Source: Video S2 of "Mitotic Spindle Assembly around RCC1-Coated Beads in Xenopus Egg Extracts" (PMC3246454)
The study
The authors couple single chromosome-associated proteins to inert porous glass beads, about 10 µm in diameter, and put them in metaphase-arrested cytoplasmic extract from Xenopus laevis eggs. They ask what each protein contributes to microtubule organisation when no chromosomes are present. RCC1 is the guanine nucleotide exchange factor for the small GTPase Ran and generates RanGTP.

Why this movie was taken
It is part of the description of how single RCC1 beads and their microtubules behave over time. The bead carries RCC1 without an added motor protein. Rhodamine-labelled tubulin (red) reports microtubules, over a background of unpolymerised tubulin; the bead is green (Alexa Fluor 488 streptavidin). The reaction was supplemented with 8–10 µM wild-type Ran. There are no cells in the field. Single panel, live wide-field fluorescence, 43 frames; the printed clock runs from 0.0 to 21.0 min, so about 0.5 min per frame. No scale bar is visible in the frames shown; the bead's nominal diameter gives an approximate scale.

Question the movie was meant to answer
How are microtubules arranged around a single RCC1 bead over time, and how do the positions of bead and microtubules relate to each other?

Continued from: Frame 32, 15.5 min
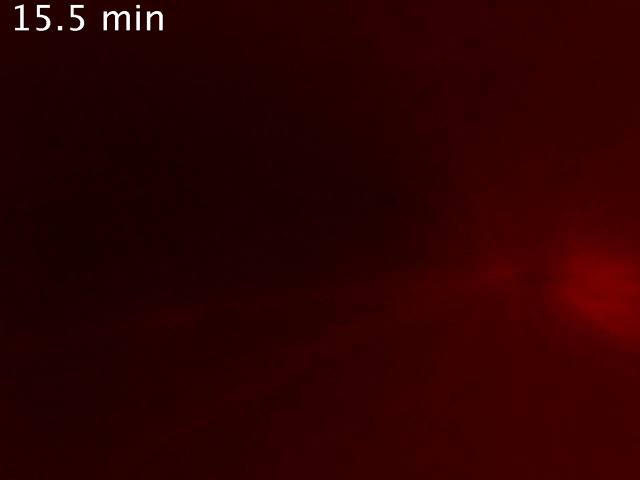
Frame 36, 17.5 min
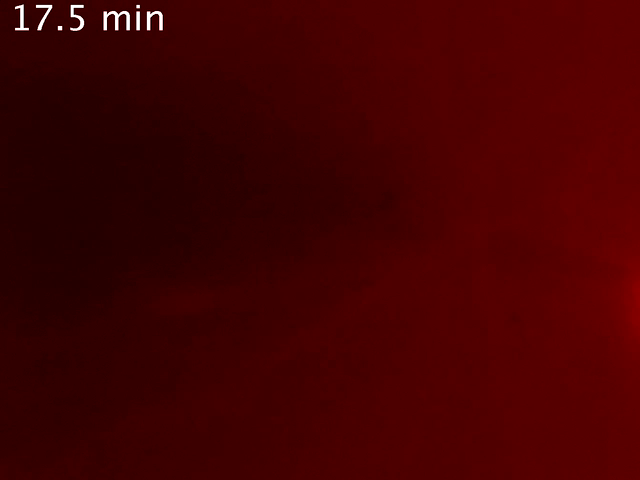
The RCC1 bead's dense array has left its old pole, and the pole is fading away. The array's pole-facing edge moves out of view by very roughly two bead diameters in 2 min, near 10 µm/min and apparently somewhat faster in the second minute. That resembles the bead's last visible pace, so the unseen bead is probably still taking its microtubules with it.

The pole stops advancing and after 16.0 min shifts sideways and slightly back by about one bead diameter. The trailing fibres and a small speck in the extract move broadly the same way, so local flow probably carries them. The array leaves against this flow, which makes common drift a poor explanation for its departure.

The pole is no longer a bright spot by 17.0 min, before the field-wide rise at 17.5 min, but both trailing fibres still converge on its position at 17.0 min and faintly at 17.5 min. It has therefore lost dense polymer before losing its aster. It probably no longer has a strong mechanical link to the bead's array and is depolymerising as RanGTP falls, although a depth change could contribute. The persistence of the fibres suggests locally stabilised bundles.

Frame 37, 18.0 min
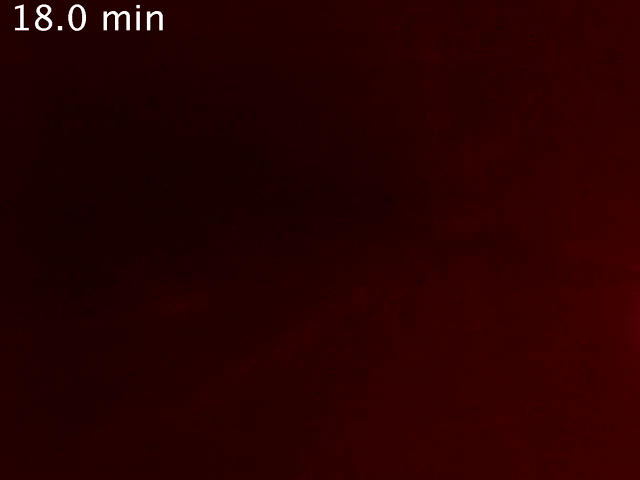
The RCC1 bead's array has almost completely left its starting territory. Only a weak glow of dense polymer remains where the array went out of view, fainter and narrower than at 17.5 min. It loses contrast against the surrounding extract, so the field-wide fall in tubulin signal does not explain all of the change. Continued travel with the unseen bead is the simplest reading, though disassembly or a depth change could look the same.

The old pole does not reappear, and the fibres no longer visibly meet there, which supports its loss as a focused structure. What remains are parts of its two outward fibres: a short bright remnant of the upper strand, almost stationary in this half minute, and an oblique length of the second fibre that diverged from the pole earlier. Neither is being carried along with the array. These microtubules are probably bundled or locally stabilised, since single microtubules in metaphase spindles in this extract last on average only about 20 s (PMC5814149).

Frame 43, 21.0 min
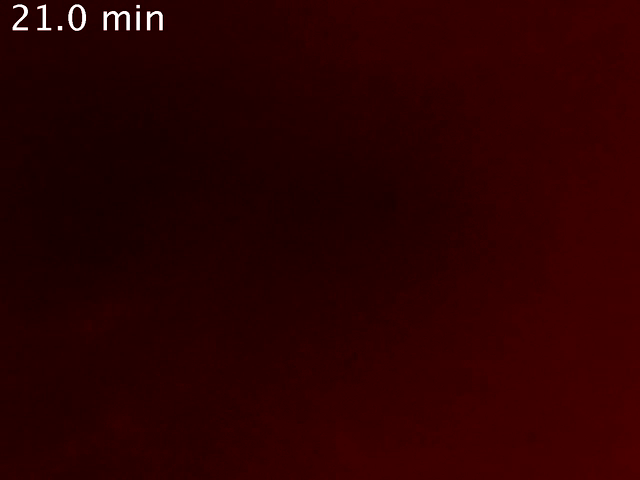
With its RCC1 source gone, this stretch of extract no longer supports an organised microtubule array. The last glow of dense polymer leaves view by about 18.5 min, and no new aster or focus forms in the next 2.5 min. This fits the array depending on RanGTP made near the bead, although the bead's fate out of view is unknown.

The remnant of the trailing strand lasts to 21.0 min, probably as bundled or stabilised microtubules, while the second fibre breaks up into faint patches. The remnant moves backward, opposite to the array's departure, by about three bead diameters in 3 min, fastest after 20.0 min. The patches shift broadly the same way. A speck elsewhere in the extract moves in a different direction, so this is not a simple stage shift; uneven extract flow is likelier than motors. Flow in this direction cannot explain the array's exit.

Overall, RCC1 sustained a one-sided, half-spindle-like array whose bead travelled outward from the pole, without a visible opposite pole. Motors recruited from extract, plus-end-directed or dynein acting on oppositely pointing microtubules, remain plausible but unproven causes, as does pushing by growing microtubules.

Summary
RCC1 on the bead loads Ran with GTP. In egg extract generally, RanGTP frees assembly factors from importins, so microtubules form nearby without centrosomes, and dynein with NuMA gathers minus ends into poles. At 0.0 min the bead already had a lopsided array with one focus about one bead diameter away. By 2.5 min the focus had drawn in and merged with polymer on the bead's flank, and bead and array drifted slowly together to 4.5 min. The array's total tubulin signal about doubled between 0.0 and 9.5 min, then levelled off and fell slightly. From about 5.5 min the bead moved outward from the focus, reaching 9–10 µm/min by 8.5 min. Microtubules filled the lengthening space as two bundles, and the separation was about four diameters by 9.5 min. From 10.0 min the pole followed. By 13.0–14.0 min the pair, about five diameters apart, looked like half a spindle, with more polymer nearer the bead than at the pole and sparse fibres radiating from the pole. The bead left view by 15.0 min. The pole then lagged, was no longer a bright spot by 17.0 min, and the dense array left view by about 18.5 min. No new array had formed there by 21.0 min.

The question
The movie answers this partly. Microtubules around this RCC1 bead form a one-sided array with a single focus, and the bead is never centred between two poles. Bead and focus are about one diameter apart or less at 0.0–4.5 min, about four at 9.5 min and about five at 14.0 min, with the bead leading and the array trailing. The changing separation shows that the bead moves relative to its microtubules, beyond any shared drift; a speck in the extract moved only about a fifth as far as the bead. Polarity is inferred: tubulin label does not show which ends face the bead, what drives it, or whether the fibres contact it. After 14.5 min the bead is out of view, so its later relationship to the array is unknown. This is also only one bead: the RCC1 bead in the companion Video S1 has a two-poled spindle and shuttles between its poles.

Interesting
1. The bead moves outward at about 9–10 µm/min without added motor. The RCC1 bead in Video S1 moves both ways along its spindle at up to about 8 µm/min, so a plus-end motor alone would not explain RCC1 bead behaviour. Recruited plus-end motors, dynein on oppositely pointing microtubules, or pushing by growing microtubules could all act here. I am confident of the movement and unsure of the cause. Depleting the chromokinesin Xkid, inhibiting dynein, tracking EB1 comets and adding inert marker beads would separate these and flow.

2. Polymer density shifts from pole toward bead (11.5–14.0 min) while total polymer no longer rises, and the pole is later lost. RanGTP from the moving source may renew microtubules there while older ones depolymerise, or sliding may carry polymer forward. I am fairly confident of the shift. Tubulin speckles, a RanGTP sensor and kinesin-5 inhibition could distinguish these.

3. A strand and a second fibre run from the pole away from the bead, the strand for more than ten bead diameters, through extract the bead never crossed. They still converge on the pole at 17.0 min, and a remnant is present at 21.0 min. They may be stabilised bundles grown or slid outward from the pole. I am fairly sure they are polymer, despite low contrast. Photobleaching recovery and labelling bundling proteins such as PRC1 would test their stability and composition.

